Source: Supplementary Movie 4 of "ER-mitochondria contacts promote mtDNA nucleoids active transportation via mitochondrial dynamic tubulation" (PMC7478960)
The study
The authors use live-cell super-resolution imaging of cultured mammalian cells to study mitochondrial dynamic tubulation (MDT), in which thin tubules rapidly extend from and retract into mitochondria, and how it relates to mitochondrial DNA and to the endoplasmic reticulum (ER).

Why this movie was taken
To image mitochondria and ER together at the cell periphery, where the two can be well resolved. Living Cos-7 cells (monkey kidney line), no treatment stated, were filmed by grazing incidence structured illumination microscopy (GI-SIM). Six panels show separate examples. Top row: mito-DsRed (mitochondria) and mEmerald-Sec61β (ER). Bottom row: Tom20-GFP (mitochondrial outer membrane) and mCherry-KDEL (ER). In all panels the display colours are mitochondria green, ER magenta. White arrowheads mark the tubulation process; the legend says yellow arrowheads mark where it starts. Scale bar 1 µm. The printed clock runs from 00:00 to 00:03, probably min:s, but its unit and the frame interval are not stated; frames may repeat.

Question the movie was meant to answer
Where on the mitochondria do tubules start, and how is that position related to the ER?

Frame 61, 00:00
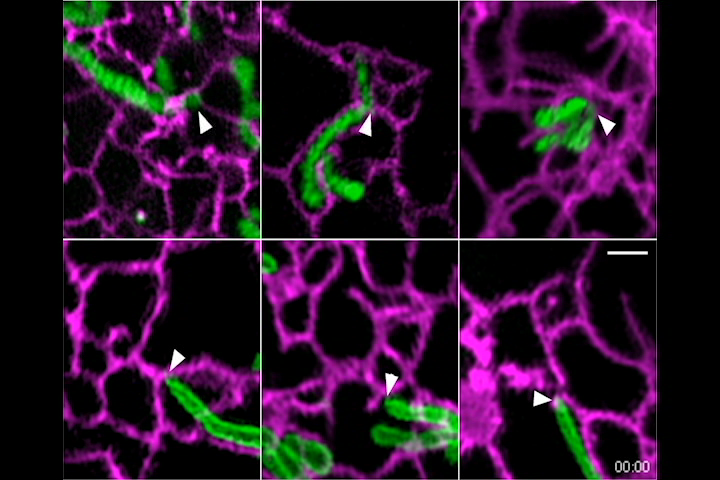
Mitochondria at the thin edge of these Cos-7 cells lie within a meshwork of ER tubules joined at three-way junctions. The two organelles are tethered at contact sites, which in other work exchange lipid and calcium and mark where mitochondria divide and where their DNA replicates. Mitochondria can also extend thin tubules, known elsewhere to be pulled by kinesin along microtubules. The movie asks whether such tubules start at particular sites, and whether the ER is there; motors, microtubules and mitochondrial DNA are unlabelled.

At this moment most of the marked mitochondria look poised rather than extended. In the Tom20 panels the outer membrane outlines blunt, closed ends. One tip abuts an ER junction, another lies beside a short ER branch, and the third overlaps KDEL signal from the ER lumen. In the mito-DsRed panels, which show the mitochondrial interior, a small bud sits just past a dense ER patch, and a clump of mitochondria borders ER strands. The remaining mitochondrion already has a thinner, dimmer segment running from a bend into the ER mesh, possibly a tubule under way.

The ER therefore lies close to every marked site, but in a network this dense some proximity is expected by chance, and overlap at this resolution does not prove tethering.

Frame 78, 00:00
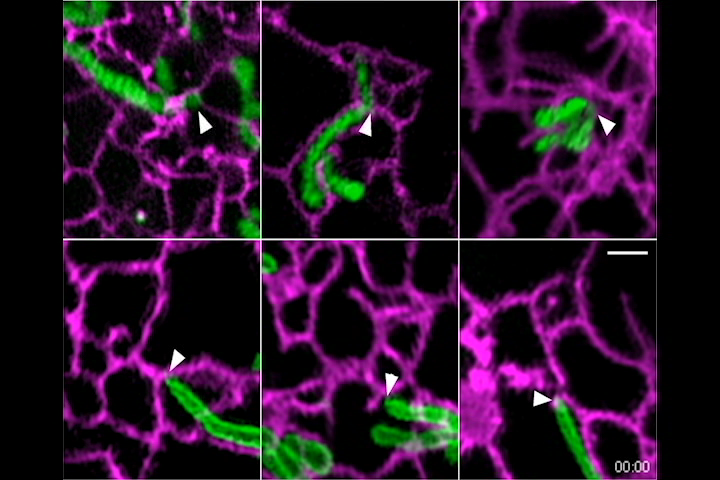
Neither the mitochondria nor the ER changed visibly over this interval. Every marked tip, bud and bend keeps its shape and its position against the neighbouring ER, and the thin mito-DsRed segment running into the ER mesh neither lengthens nor retracts. ER tubules in living Cos-7 cells usually shift within seconds, so an unchanged network in all six examples, with the clock still at 00:00, probably means that little or no time has passed or that the same image is being held. The stillness is therefore not evidence that contact sites are stable or that the ER is anchoring these tips. Whether the thin segment is a growing tubule or simply a narrow stretch of mitochondrion also remains open until it moves.

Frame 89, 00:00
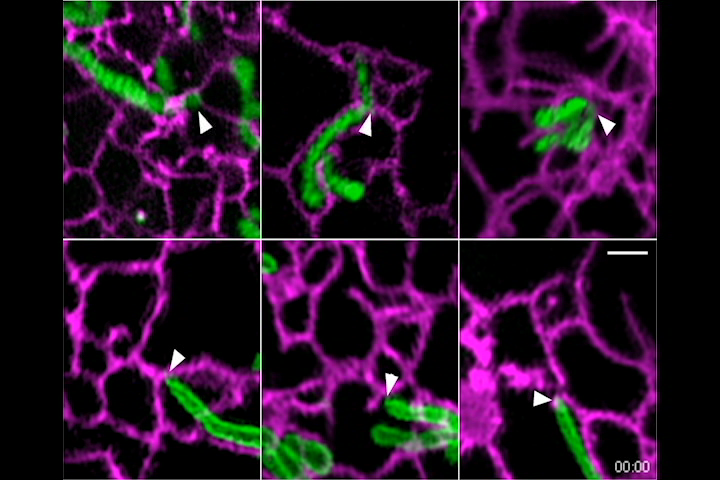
The mitochondria and ER again show no visible change. All six marked sites, including the thin mito-DsRed segment in the ER mesh, keep the same form and the same ER neighbours. Even the fine grain of the Sec61β signal looks the same, and in a living cell that should vary with each new exposure. This strengthens the earlier suspicion that one image is being held, so the stillness says nothing about how long mitochondria wait before extending a tubule or how firmly the ER holds them. The ER's closeness to each site remains a single snapshot of position, and only later movement can show whether tubules start there.

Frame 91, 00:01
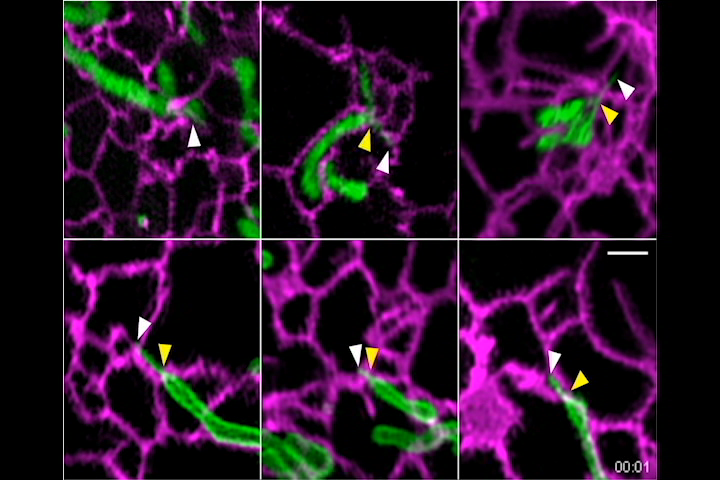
Mitochondria in five of the six examples have now sent out thin tubules, while the bud in the remaining mito-DsRed example has swung round and only lengthened slightly. The tubules reach roughly 0.4–0.9 µm and are much narrower than their parents, so a small patch of membrane was probably pulled out locally. Tom20 shows that outer membrane extends into them, and the faint mito-DsRed signal suggests that some matrix enters too. A pull by kinesin on an unseen microtubule would explain this.

Each tubule starts where the mitochondrion meets ER, and several follow an ER strand; in one Tom20 example the tubule runs to an ER junction. The mitochondrion with the shortest tubule, however, has shifted its own tip by about 0.7 µm to reach ER that was already there, and it has narrowed to about 0.3 µm in front of a 0.5 µm bulge, where little ER overlaps. ER-associated start sites remain favoured, but ER and mitochondria may simply share microtubule tracks, or moving ER may drag the attached tip.

The thin segment suspected earlier of being a growing tubule keeps nearly the same form, while a different tubule leaves the bend beside it.

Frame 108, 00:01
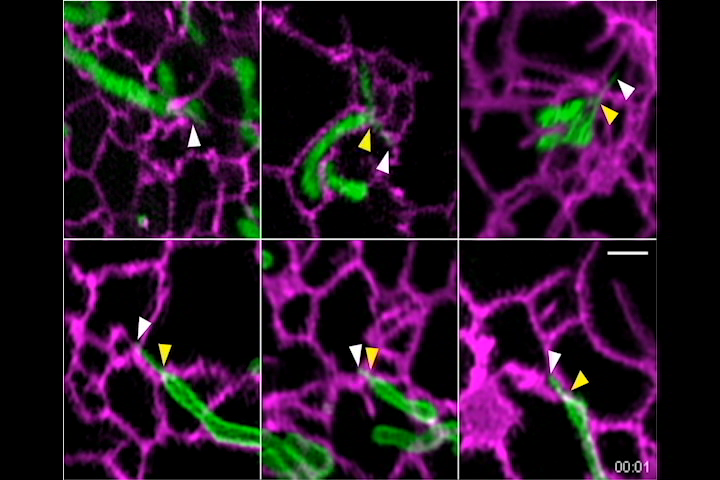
The new tubules neither lengthened nor retracted over this interval, and the ER around them did not move. Tubule tips, narrow bases and neighbouring ER strands match the previous view down to the fine grain of the Sec61β signal, and the clock still reads 00:01, so this is almost certainly the same exposure held on screen. It therefore does not show that the tubules have paused, or that ER contact holds their tips in place.

The held image also means that all the growth seen so far falls between just two recorded time points. If the clock is in seconds, 0.4–0.9 µm in about one second is within the range of kinesin-driven transport measured elsewhere. That fits a motor pull but does not identify one, since ER sliding along microtubules can reach similar speeds.

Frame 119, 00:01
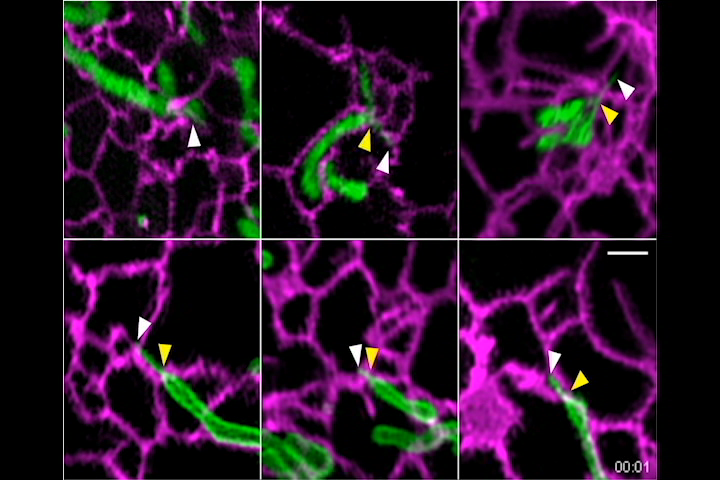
The mitochondrial tubules and the ER again show no visible change. In all five examples the tubules keep the same length, narrow base and ER neighbours, and the bud in the sixth is no longer than before. With the clock still at 00:01, this is most likely the same held exposure, so it says nothing about whether the tubules have paused, are still being pulled, or are about to retract.

The held view does allow one comparison. The short mito-DsRed bud lies against one of the densest nearby patches of Sec61β-labelled ER, yet it has not been drawn out into a thin tubule as the other five have. ER closeness alone therefore does not seem to set when a tubule grows. A single time point cannot separate a later start from a weaker or absent pull, and neither motors nor microtubules are labelled, so the bud says nothing yet about how far a tubule from this site could extend.

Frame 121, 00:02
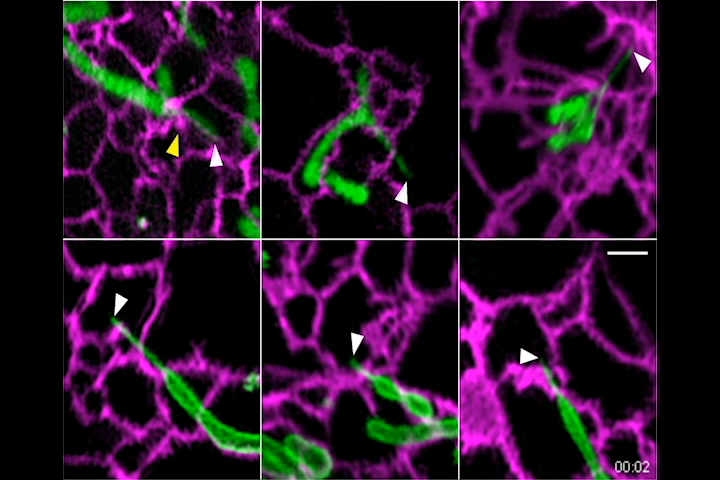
The mitochondria are still extending their tubules, with all six now clearly drawn out. Tips have advanced a further 0.3–0.9 µm or so, and the longest tubules reach about 1.5–1.8 µm. The mito-DsRed bud that had lagged is now a tubule of roughly 1.2 µm, starting at its dense Sec61β-labelled ER patch, so this site simply started later.

The bases remain beside ER, but several tips now cross openings in the mesh where little ER is visible. Dragging by an attached ER strand thus becomes less likely as a general explanation, and a pull along unlabelled microtubules more likely. The late tubule is an exception: a faint ER strand now lines one side of it almost to the tip, across a space that held none before, so tubule and ER may be drawn out together there.

The parent organelles probably feel tension: one Tom20-labelled mitochondrion has lost its kink behind the tubule. The one that had already narrowed now forms two clear beads. Its neck is still about 0.3 µm wide, but KDEL-labelled ER has come to overlap it. Because the narrowing preceded that overlap, tension may explain it better than ER-associated constriction; the outer membrane still appears continuous, so it is not division.

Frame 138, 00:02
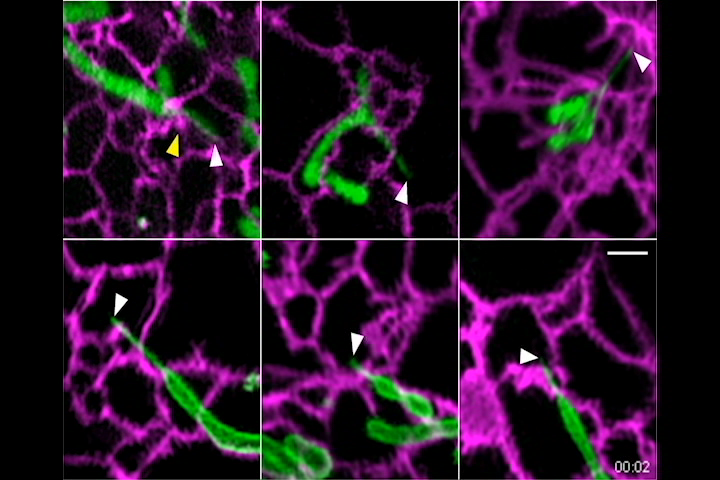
The mitochondrial tubules and the ER did not visibly change. All six tubules keep their length, tip position and ER neighbours, and with the clock still at 00:02 this is most likely the same exposure held on screen. It therefore cannot show whether the tubules have stalled, are still being pulled or are about to retract.

The held view does show how the mitochondrial interior fills these tubules. In the mito-DsRed example that bends around an ER loop, the signal falls steeply from the bend into the tubule but continues all the way to the tip. It dips to roughly half over about 0.1 µm just past the ER strand that the tubule crosses, without disappearing. Matrix marker has therefore probably entered the whole tubule, thinned out by its small bore. So short a dip could be a slight narrowing or uneven labelling, and overlap with the ER signal makes it look more like a break than it is; it is not evidence of division or of ER squeezing.

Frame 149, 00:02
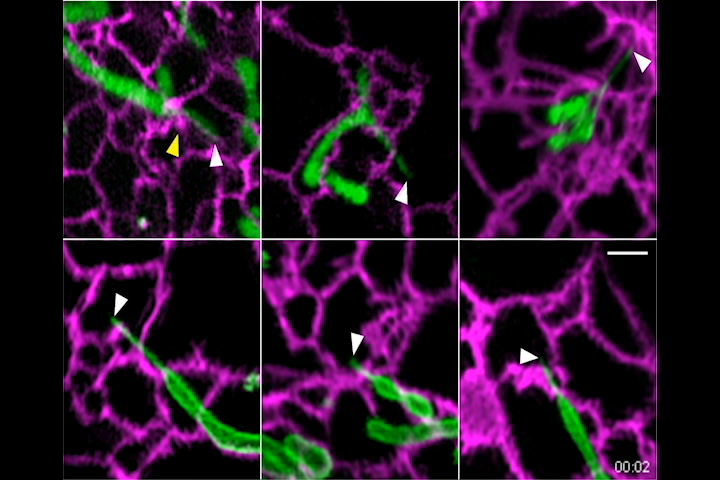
The mitochondrial tubules and the ER did not visibly change: tips, bases and the beaded Tom20 mitochondrion all match the previous view with the clock still at 00:02, so this is most likely the same held exposure. It gives no evidence that extension has stopped or that the ER is holding the tubules in place.

The Tom20-labelled membrane does show how narrow the tubules are. Along the parent mitochondrion, about 0.45 µm wide in the longest example, it appears as two walls around a darker interior, but in the tubule the walls merge into a single line. That line is only about 0.17 µm wide with blur included, so the tubule is probably about 100–150 nm across, within the 80–200 nm reported for such extensions in other work (PMC10215794). So narrow a tube holds little matrix, which may by itself explain much of the dim mito-DsRed signal in the other tubules, without any constriction or division.

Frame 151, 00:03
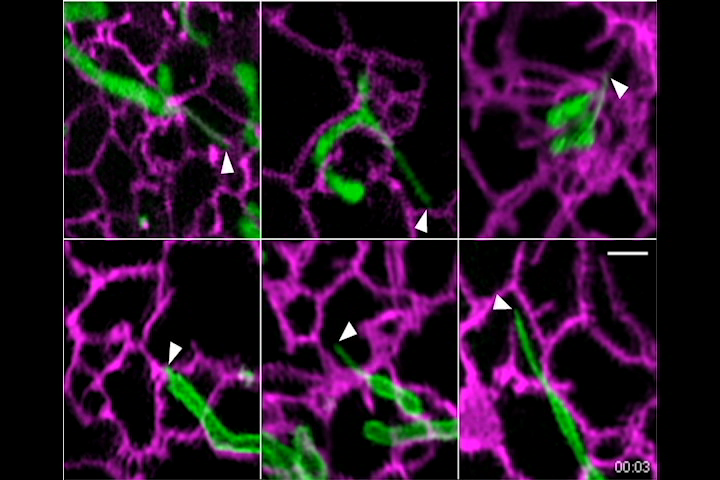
The mitochondria now part ways: four keep extending their tubules while two pull them back. One Tom20 tubule of roughly 1.8 µm has retracted completely, leaving a blunt end at the ER contact where it began, and the tubule from the mito-DsRed clump has shortened by about 0.8 µm. Probably the motors let go and membrane tension recoiled the tubule, though dynein could also pull it back.

The four growing tips advanced about 0.3–1.3 µm. The fastest, in a Tom20 mitochondrion, carries roughly 40% more outer-membrane label per length and looks slightly wider, so more membrane has probably flowed in. KDEL-labelled ER still crosses at its start, but the tubule is hardly narrower there than along its shaft, so constriction is not shown.

In the mito-DsRed example with the bend, now about 2.7 µm long, the parent's slack loop has been drawn in by another 0.5 µm or so, as expected if the pulled tubule draws on its parent for membrane and matrix.

Nearby ER strands have rearranged, mostly not as a unit with the tips, which further weakens dragging by the ER. The exception is the late-starting mito-DsRed tubule, which carries a faint ER strand to its tip.

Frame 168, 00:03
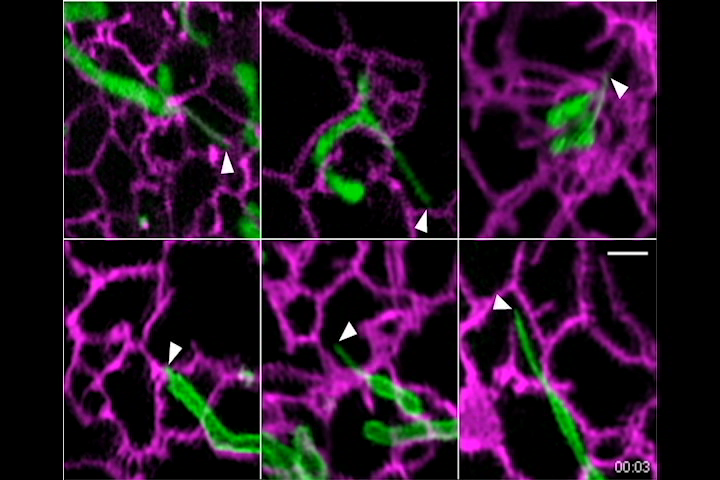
The mitochondrial tubules and the ER did not visibly change. The four long tubules keep their tips, and the two that pulled back are no shorter or longer. The clock still reads 00:03 and the Sec61β grain is the same, so this is most likely the same held exposure and says nothing about whether any tubule has stopped.

The held view does help interpret the fully retracted Tom20 example. Its outer membrane is again two separate walls almost to the blunt end, and no detached piece lies just beyond the tip. The tubule's membrane was therefore probably drawn back into the parent mitochondrion, not pinched off, although a fragment could have moved away between recorded time points. If the clock is in seconds, about 1.8 µm was lost in roughly one second. Elastic recoil could easily do that, while dynein would have to run near the fast end of speeds measured elsewhere.

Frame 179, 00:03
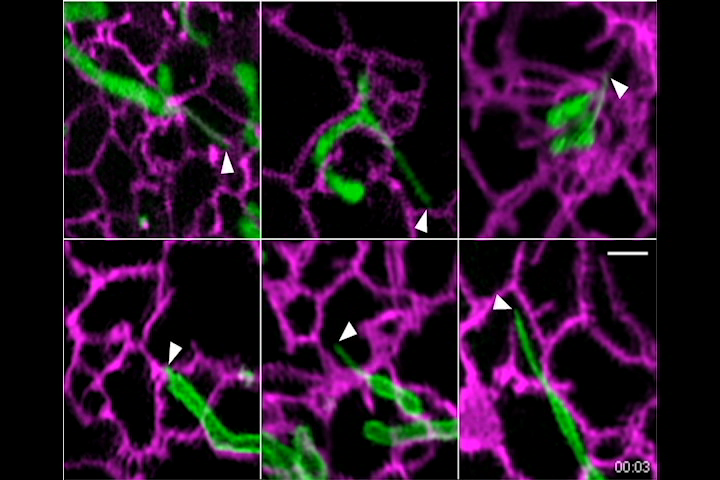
The mitochondrial tubules and the ER did not visibly change. All tips, bases and neighbouring ER strands match the previous view at the same 00:03 clock reading, so this is most likely still the held exposure. It cannot show whether the four long tubules have stopped or whether the shortened one is still retracting.

Across the recorded time points, ER was near each start site before its tubule was drawn out. In the fully retracted Tom20 example, the blunt mitochondrial end still touches KDEL-labelled ER after the tubule has gone, so ER presence there does not depend on the tubule persisting. That fits a pre-existing contact marking where tubules start. It is not uniform, however: the beaded Tom20 mitochondrion moved its tip about 0.7 µm to the ER from which its tubule grew, so there the contact formed shortly before or during tubulation. Six chosen examples in a dense network also cannot exclude chance proximity or shared microtubule tracks. Whether mitochondrial DNA also sits at these sites cannot be judged, because it is unlabelled.

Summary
Mitochondria in the thin edge of these Cos-7 cells extend narrow tubules from local points beside the ER. The movie has four distinct time points; the rest are held frames. At 00:00 the marked mitochondria show blunt tips, a small bud, a bend and a clump edge, all close to ER. By 00:01 five have extended tubules of about 0.4–0.9 µm. By 00:02 all six have, the longest at that time about 1.8 µm. At 00:03 four tips are still advancing, the two longest tubules reaching about 2 and 2.7 µm, while one tubule has fully retracted and another has partly shortened. Tom20 shows that outer membrane enters the tubules, and mito-DsRed, continuous to the tips, shows that some matrix does too. The speed, if the clock is in seconds, and the straight paths into ER-poor openings suggest motors pulling along microtubules, opposed by membrane tension. Motors and microtubules are unlabelled, so this remains inference. The ER rearranged meanwhile, mostly not in step with the tips; one late-starting tubule is an exception.

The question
Tubules start at discrete points where the mitochondrion meets ER: at mitochondrial tips or a terminal bud in four examples, at a bend in one and at a clump edge in one. The first 00:01 frame shows this for five, and the first 00:02 frame for the delayed bud. The 00:00 frames show ER already near every site, though one Tom20 mitochondrion moved its tip about 0.7 µm to the ER where its tubule then began. At 00:03 the retracted Tom20 tip still touches ER. The movie therefore answers the question partly. Position is clear in all six examples, but they were chosen, the ER is dense, and there are no control sites or tether markers. It cannot show that ER contact causes tubulation.

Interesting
First, in the late-starting mito-DsRed example a faint Sec61β-labelled ER strand appears along the growing tubule at 00:02 and reaches its tip at 00:03, across a space that held none before. ER and mitochondrion may be pulled out together, or one may follow the other along a shared microtubule. Confidence in the overlap is moderate, from one example. Faster imaging with a microtubule label, and tether depletion, would test it.

Second, the Tom20 mitochondrion that moved its tip has a neck of about 0.3 µm between wider parts by 00:01, when little ER overlaps it. ER lies over the neck at 00:02 and 00:03, while the neck relaxes to nearly 0.4 µm. Tension-driven pearling fits this order better than early ER-associated constriction. Confidence in the shape is high, in the cause low. Labelling Drp1 and pulling mitochondria mechanically would help separate them.

Third, in the mito-DsRed example with the bend, the parent's curved loop draws in by about 1 µm between 00:00 and 00:03 and its thin side arm by about 0.4 µm, while the tubule lengthens to about 2.7 µm. The parent may therefore supply membrane and matrix. Confidence in the shortening is moderate and in the cause low, because parts could have moved out of the thin illuminated layer. Volumetric imaging with matrix and outer-membrane labels would test it.

